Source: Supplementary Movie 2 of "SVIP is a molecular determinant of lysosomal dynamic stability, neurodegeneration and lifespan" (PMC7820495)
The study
The authors study SVIP, a small protein that binds the ATPase VCP, in Drosophila, and ask what it does at lysosomes in muscle. In healthy fly muscle, lysosomes were already known to form a moving network of tubules, visible only in live tissue. The authors also made a fly version (S82L) of an SVIP variant (S77L) found in one patient with fronto-temporal dementia.

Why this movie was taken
It shows live body wall muscle of a third-instar larva over-expressing SVIP-S82L; the related figure uses animals with one normal copy of the SVIP gene (SVIP knockout/+). A companion movie shows over-expression of normal SVIP. Single panel, one channel: Spin-RFP, a lysosomal membrane protein, shown in magenta. Dissected larvae were imaged in saline; the general live-imaging method is a 100x objective with deconvolution. 71 frames; frame interval, duration and scale are not given, and no clock or scale bar is visible in the frames seen.

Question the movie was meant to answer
What shapes do lysosomes have in muscle expressing this SVIP variant, and how do they behave over time?

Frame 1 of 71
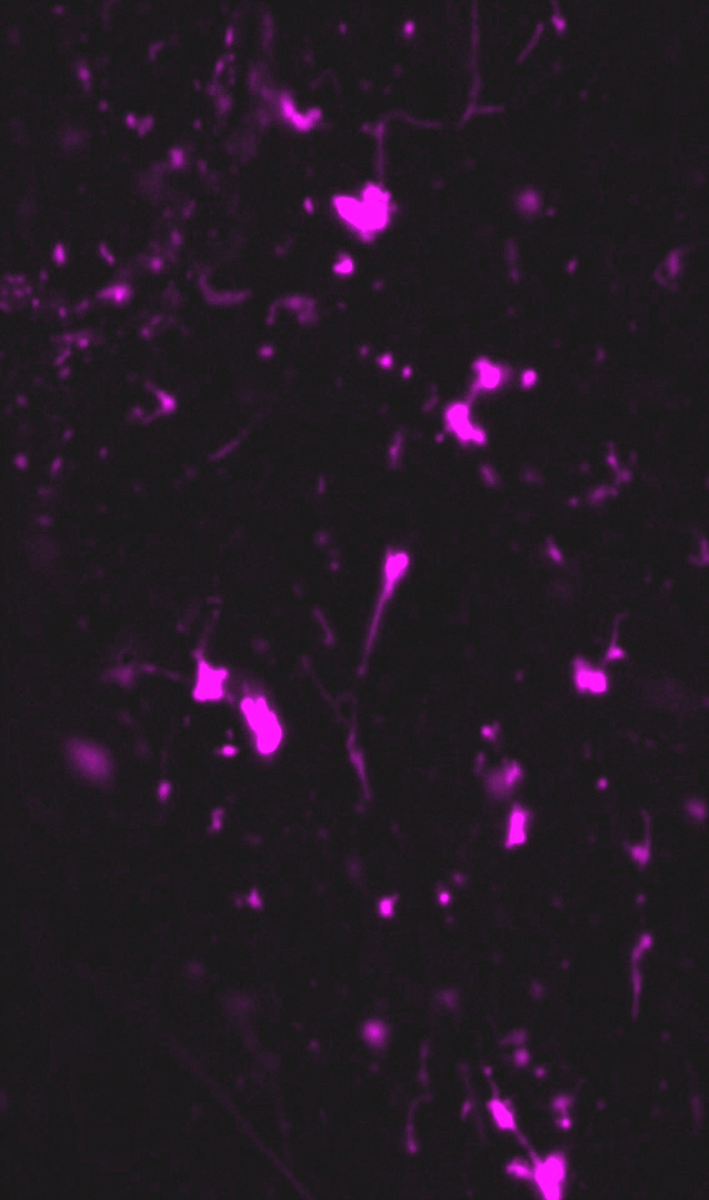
This larval body wall muscle is a single multinucleate fibre, whose lysosomes digest material delivered by autophagy and endocytosis. In healthy fly muscle, earlier work found these lysosomes drawn out into a moving, interconnected network of tubules that collapses without microtubules or without the catalytic activity of VCP [PMC4574298]. In other cells, motors pull such tubules out along microtubules, and fusion and fission remodel them. VCP is an ATPase that extracts proteins from membranes and complexes, and SVIP binds it; the experiment asks whether the patient-type variant, SVIP-S82L, leaves lysosomes able to form and remodel tubules. Spin-RFP marks their limiting membrane.

At the start, the lysosomal membrane is split among about a hundred separate pieces, the largest holding only about a tenth or less of the visible membrane length. In the companion movie of normal SVIP, over 95% of it belongs to one connected network at the start. Here much of the signal sits in swollen, irregular bodies, some paired or joined by a bridge, with many small vesicles between them. Tubulation is not abolished: one central lysosome tapers from a bulbous head into a long tail, a faint branched tubule lies just beyond its tip, and other large bodies carry thin extensions. The large bodies are probably enlarged lysosomes or tight clusters, though saturated signal hides their interior. The contrast points to the variant, but it rests on one movie of each, and one frame cannot show whether tubules are growing or static.

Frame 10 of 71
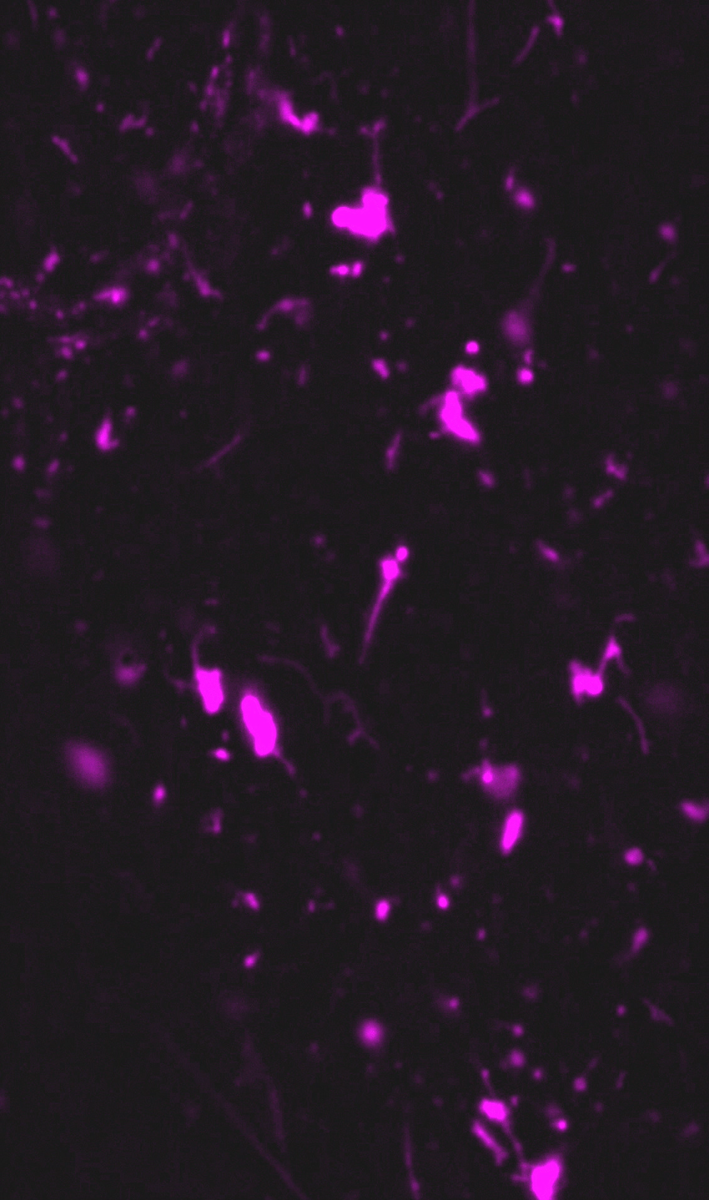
The lysosomes are remodelling continuously, so SVIP-S82L expression has not frozen their membranes. Their large bodies hold position while thin tubules and small vesicles change around them, as if motors pull on pliable membrane that belongs to fairly anchored compartments. The bridged pair shows this best: its lower member pushes out a short tubule that is gone by the next frames, the two bodies draw together, and a small round vesicle appears beside the upper one and then stands apart, probably a fission product. Near the large heart-shaped lysosome, which grows a blunt lobe, a small lysosome stretches and resolves into two puncta, again consistent with fission.

The central tailed lysosome keeps its tail but gains a small round body at its head, which could be budding or docking. The faint branched tubule beyond its tip has been rearranged, though tubules can also leave the focal plane. Exchange is therefore local, and no connected network has assembled.

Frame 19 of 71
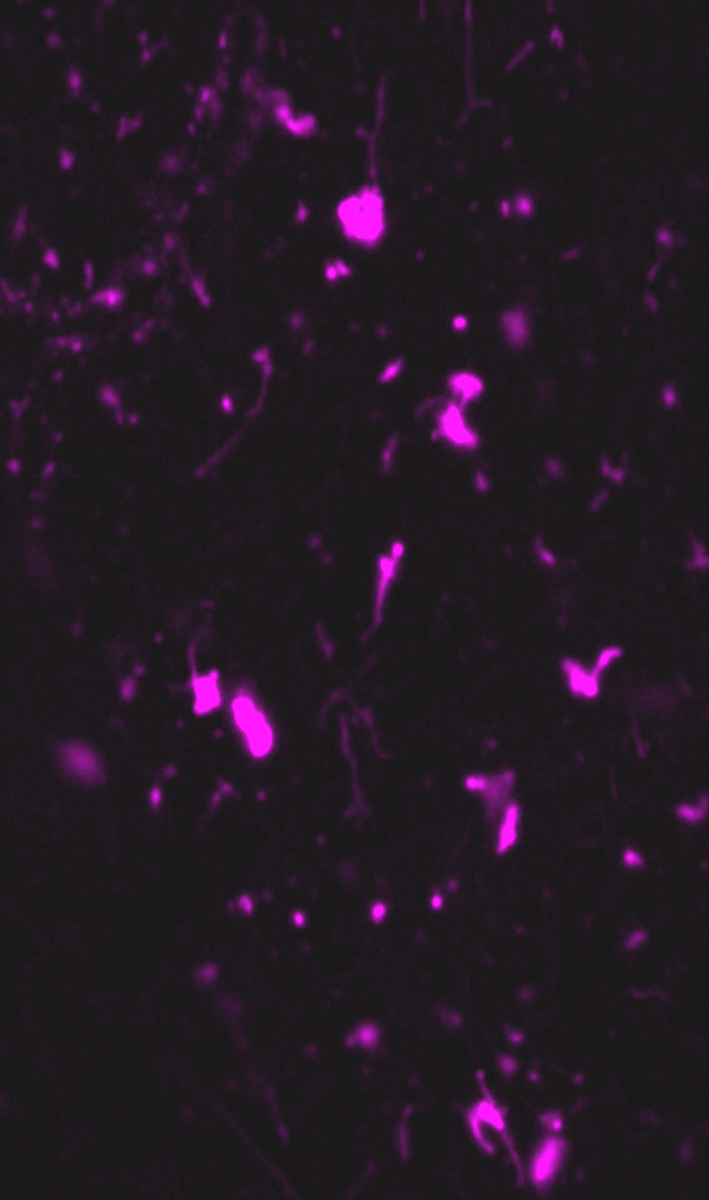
The lysosomes are now linking through their tubules, so SVIP-S82L expression leaves tubule extension, and apparently contact, possible. Below the large heart-shaped lysosome, a hooked tubule straightens and lengthens toward a separate faint tubule, and by the end the two form one long, continuous line. This suggests tip-to-tip fusion, although without seeing membrane or contents mix, close docking looks the same.

The central lysosome's tail reaches the branched tubule, which sends one arm away from it and another toward a neighbouring large body. The tail then shortens and the second arm fades, so these links are short-lived, or partly leave focus. My earlier view of purely local exchange was too narrow: a small network forms transiently but does not persist.

The heart-shaped lysosome takes back its lobe and rounds up while its thin tubule lengthens, probably because motors pull the tubule while the body relaxes. The large bodies still barely travel.

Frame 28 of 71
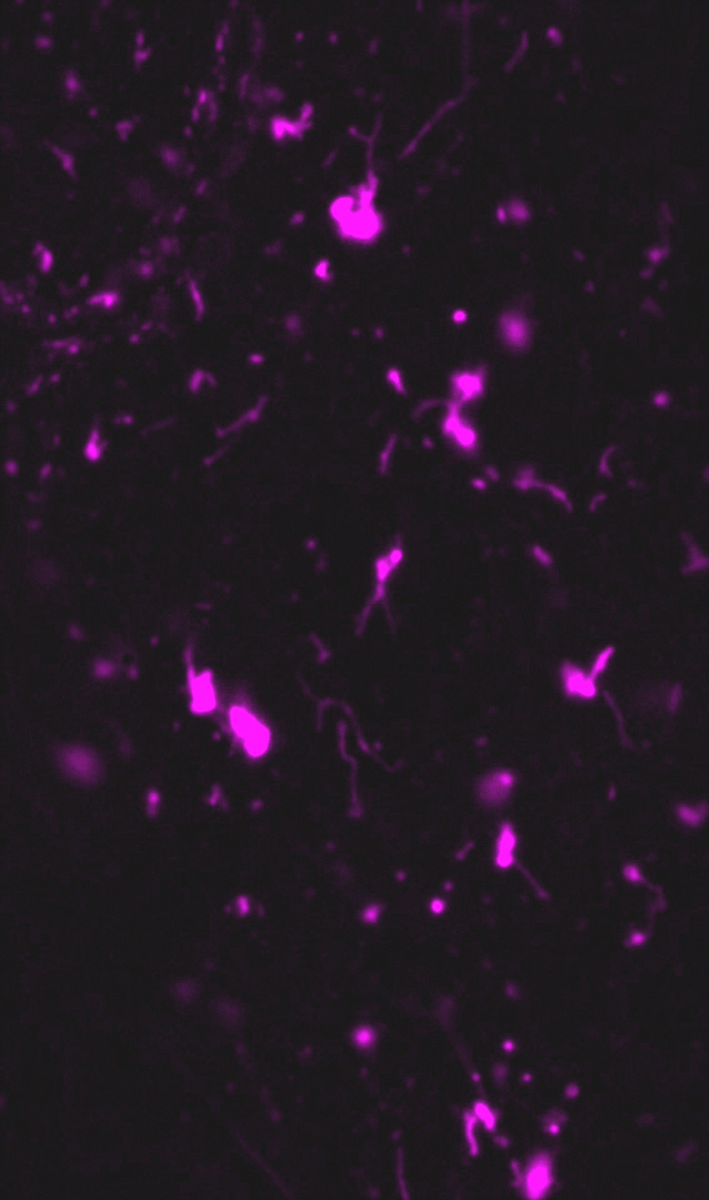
The lysosomes are both making and cutting tubules, so SVIP-S82L expression leaves the full remodelling cycle running, though the links it makes do not last. In the bridged pair, the lower lysosome stretches, sends a long tubule away, then rounds up as a bright tubule segment stands apart, with small puncta between. This looks like extension followed by scission, probably as motor tension narrows the neck, although a middle stretch could have left focus.

A thin tubule briefly joins a small lysosome to one of the large paired bodies, then recoils and breaks into puncta. The long tubule below the heart-shaped lysosome sheds its head, then sends a branch toward a small lysosome, which soon fades.

The two puncta that had separated beside the heart-shaped lysosome become one body again and stay so, consistent with refusion. The central lysosome's tail now forks, probably along diverging microtubules, while the swollen bodies remain anchored.

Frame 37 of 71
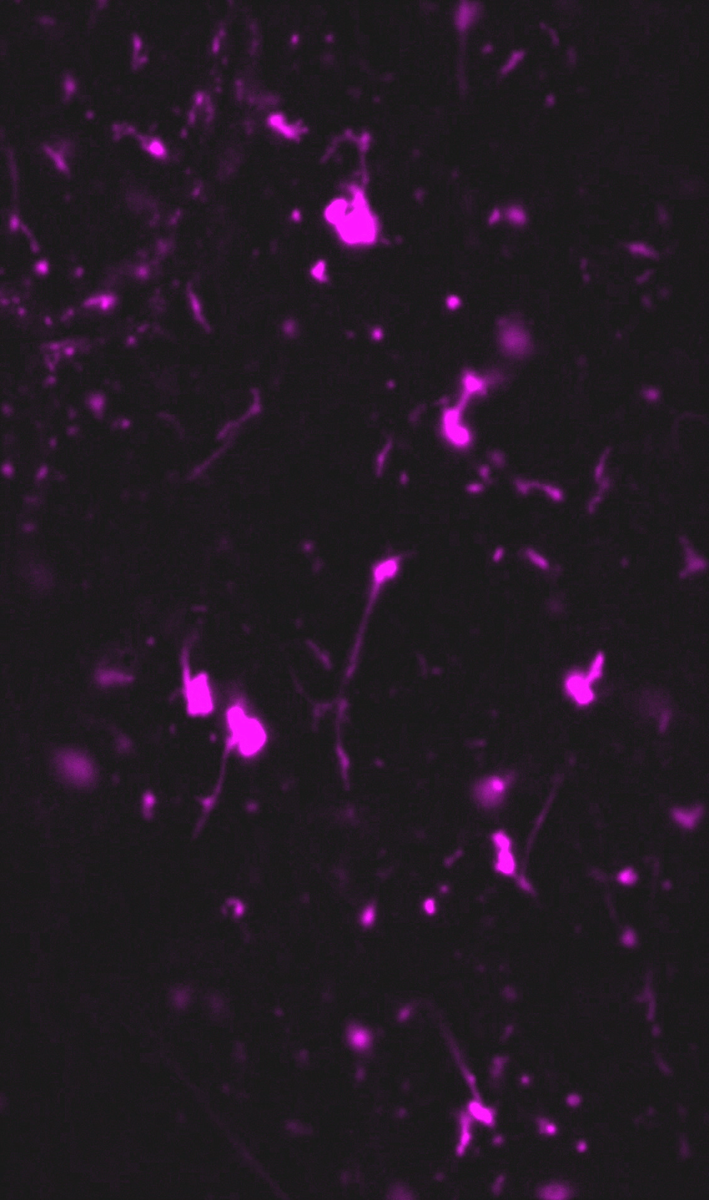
The lysosomes are rebuilding links from tubules, and some now last longer, so my remark that links do not last was too broad. The central lysosome's forked tail resolves into one strand, shortens, then extends until it meets the branched tubule. The two remain one continuous line to the end of the interval, while the lysosome's two-part head becomes a single body. Persistent alignment makes fusion more likely than a passing touch, though stable docking could look the same.

The long tubule below the heart-shaped lysosome draws its fork into one line, then shows two strands again, one lying with its tip against the other. Those strands may have been overlapping neighbours all along, so this is weak evidence for fusion. One of the large paired lysosomes extends a tubule, probably motor-driven, while its body stays in place.

Growth is balanced by loss. Near the field's edge, a long tubule shortens as a bright body appears along its path, consistent with membrane recoiling into a vesicle. The lysosome to the right of the central one swings a tubule sideways, and it vanishes by retraction or loss of focus. Tubule turnover thus continues with SVIP-S82L, without a cell-wide network forming.

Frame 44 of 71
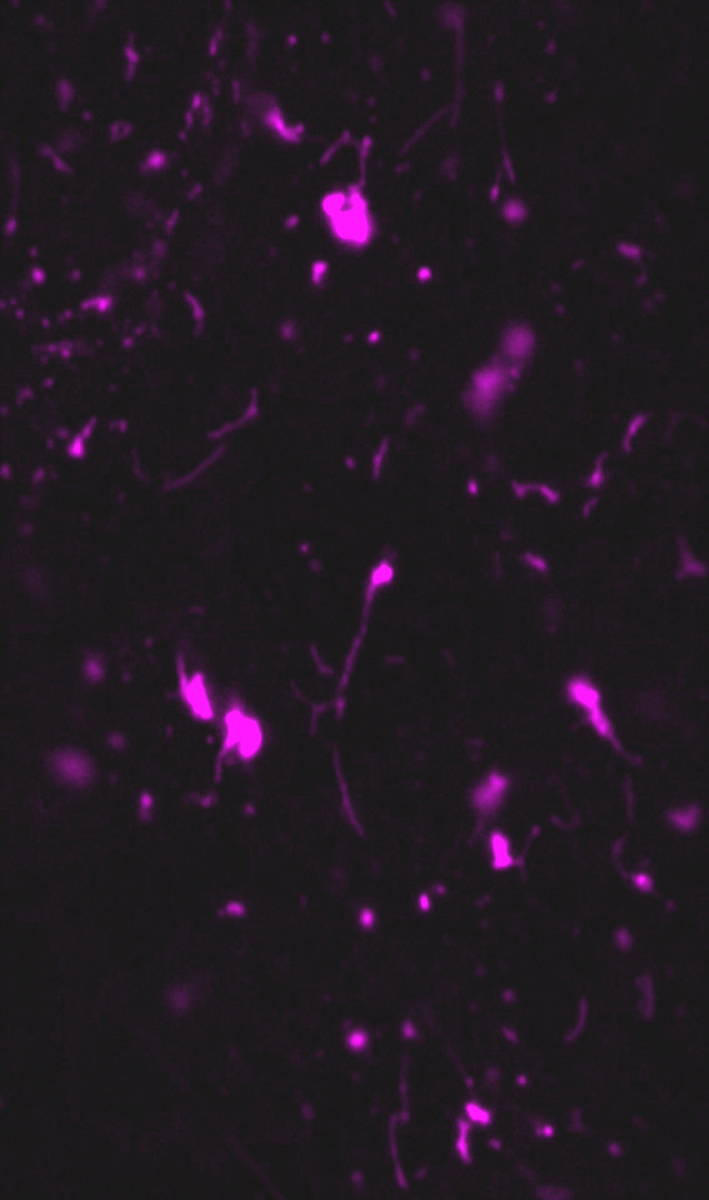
The lysosomes are redirecting their tubules, and one large body now changes shape along with its tubule. The lysosome to the right of the central one absorbs its short arm and extends a thin tubule from the opposite side. Its body then stretches along that tubule, as if motor pulling draws stored membrane into it.

The central lysosome's tail stays joined to the branched tubule without a break, but the strand beyond the branch point is only loosely attached: a gap opens early in the interval, closes for a few frames and opens again at the end. Reversible docking or dips out of focus fit this alternation better than a single clean scission. The long tubule below the heart-shaped lysosome is clearly two strands again, so that link was also reversible, or only overlap.

One of the large paired lysosomes shortens its tubule, leaving a punctum near the former path. The bridged pair's upper member stretches toward a third, blurred body beyond it. Both members then blur, lower one first, while their neighbours stay sharp, so the pair probably moves in depth; the swollen bodies are less anchored than I suggested.

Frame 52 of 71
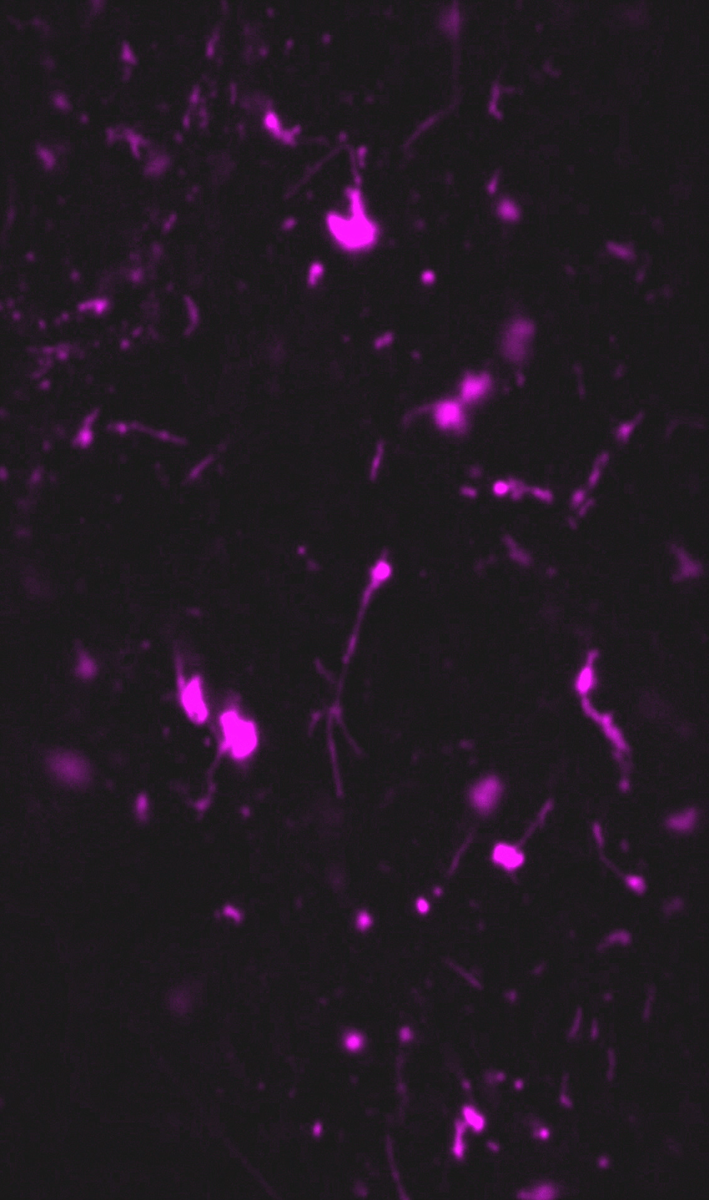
The lysosomes are moving membrane along their tubules as well as extending them. The lysosome to the right of the central one first stretches, then splits into a rounded head and a bright swelling that travels outward along the thin tubule between them, while the swelling's own tip reaches close to the hooked tubule of a lysosome below before drawing back. The tubule later turns wavy and beaded while the head sends a projection the opposite way. Probably motors pulled stored membrane outward, then tension dropped.

The central lysosome's line closes almost at once and now stays closed. Its far strand shortens, then lengthens again, while a nearby short segment comes against the tail and another arm appears, making a small multi-armed hub.

The bridged pair comes back toward focus as two touching bodies with a thin tubule attached. They are its original two members, since the blurred body beyond them was a separate lysosome before the pair dimmed; nothing here shows division. Their return supports movement in depth. A bright vesicle also comes to rest against a short tubule, consistent with docking.

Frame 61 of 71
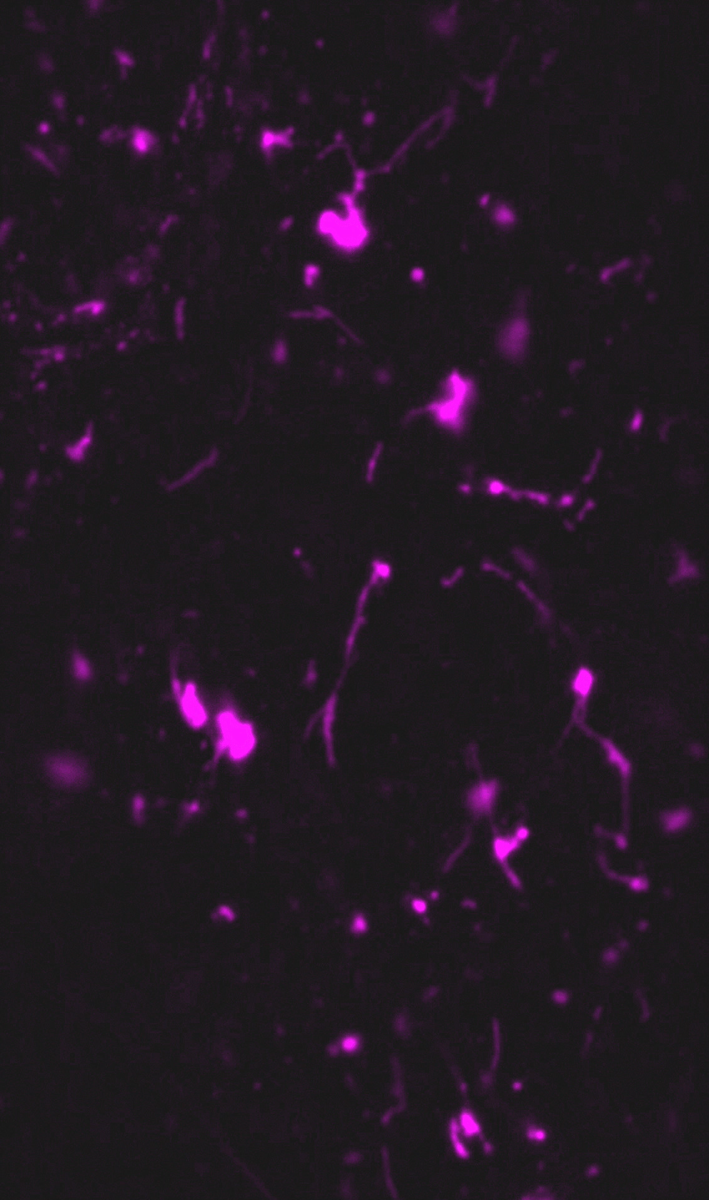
The lysosomes are building new tubule links while dismantling others. A neighbouring strand grows to the heart-shaped lysosome's stalk early on, and the two stay joined to the end, which favours fusion over a passing touch, though stable docking remains possible.

The lysosome to the right of the central one extends a thin tubule that briefly lines up with a strand beyond it, then withdraws, leaving that strand separate. Its bright swelling moves back close to the head, leaving a short piece of tubule standing alone further out, and later travels outward again to about twice that distance, so membrane transport along this tubule is reversible, probably through shifting motor pull and tension. The swelling's far end regains the stranded piece and now lies against the hooked tubule of the lysosome below, apparently touching.

The central lysosome's hub loses arms, so it was transient, but its tail stays continuous. Another lysosome's arm shrinks to a punctum as a new tubule grows from its opposite side. The bridged pair sharpens and draws together into one compact, irregular outline that still narrows between its two members, so they stay in contact without clearly merging.

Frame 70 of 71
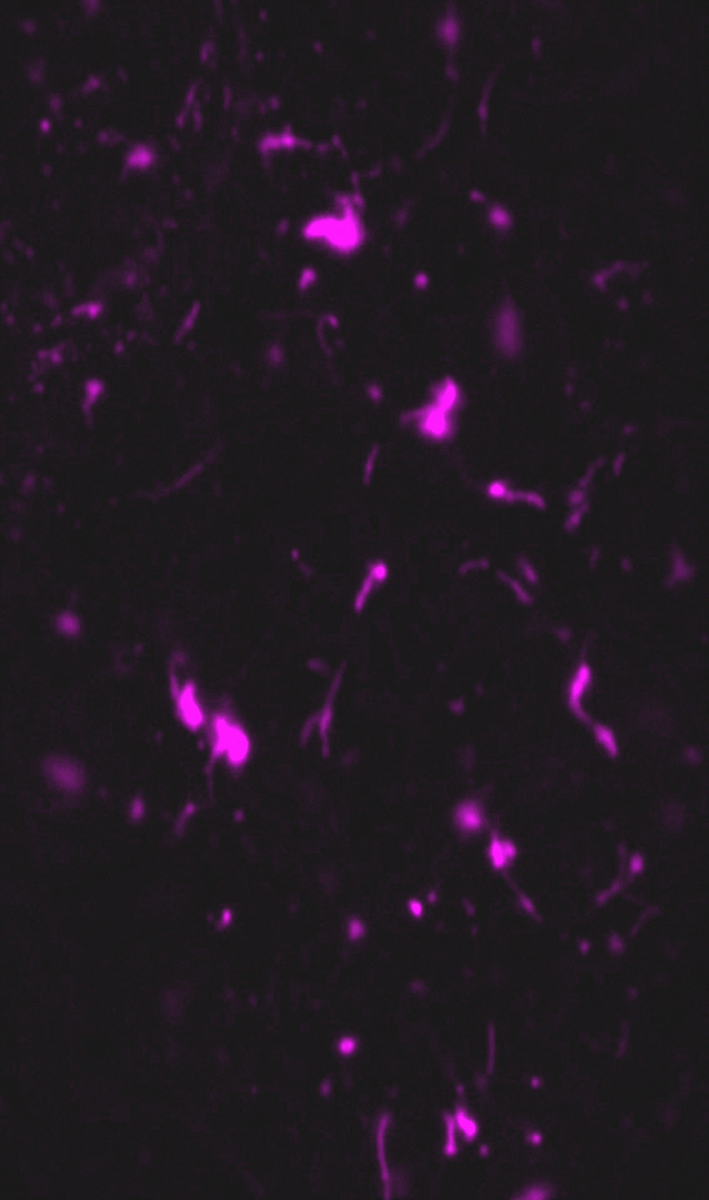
The lysosomes are mostly cutting links now. The central lysosome's tail, continuous with the branched tubule since its earlier link-up, thins in the middle and breaks about midway through the interval, leaving a short thick stub and a free branched piece. The gap persists, so scission followed by recoil is more likely than another focus dip; motor tension probably narrowed the tubule first.

The heart-shaped lysosome loses its long strand early, so that junction was less stable than I suggested. Its other arm reaches a neighbouring lysosome, which stretches toward it, while the heart-shaped body pushes out a broad lobe on the same side. These may be aligned pulls along shared microtubules, but fusion is unproven.

The lysosome to the right of the central one loses contact with the hooked tubule below, and its swelling slides back toward the head, closing roughly two fifths of the distance between them. The head elongates toward it, consistent with membrane flowing along the remaining bridge. Tubule turnover persists with SVIP-S82L, but every link stays local, whereas in the normal-SVIP companion side tubules come and go while the parent network stays connected.

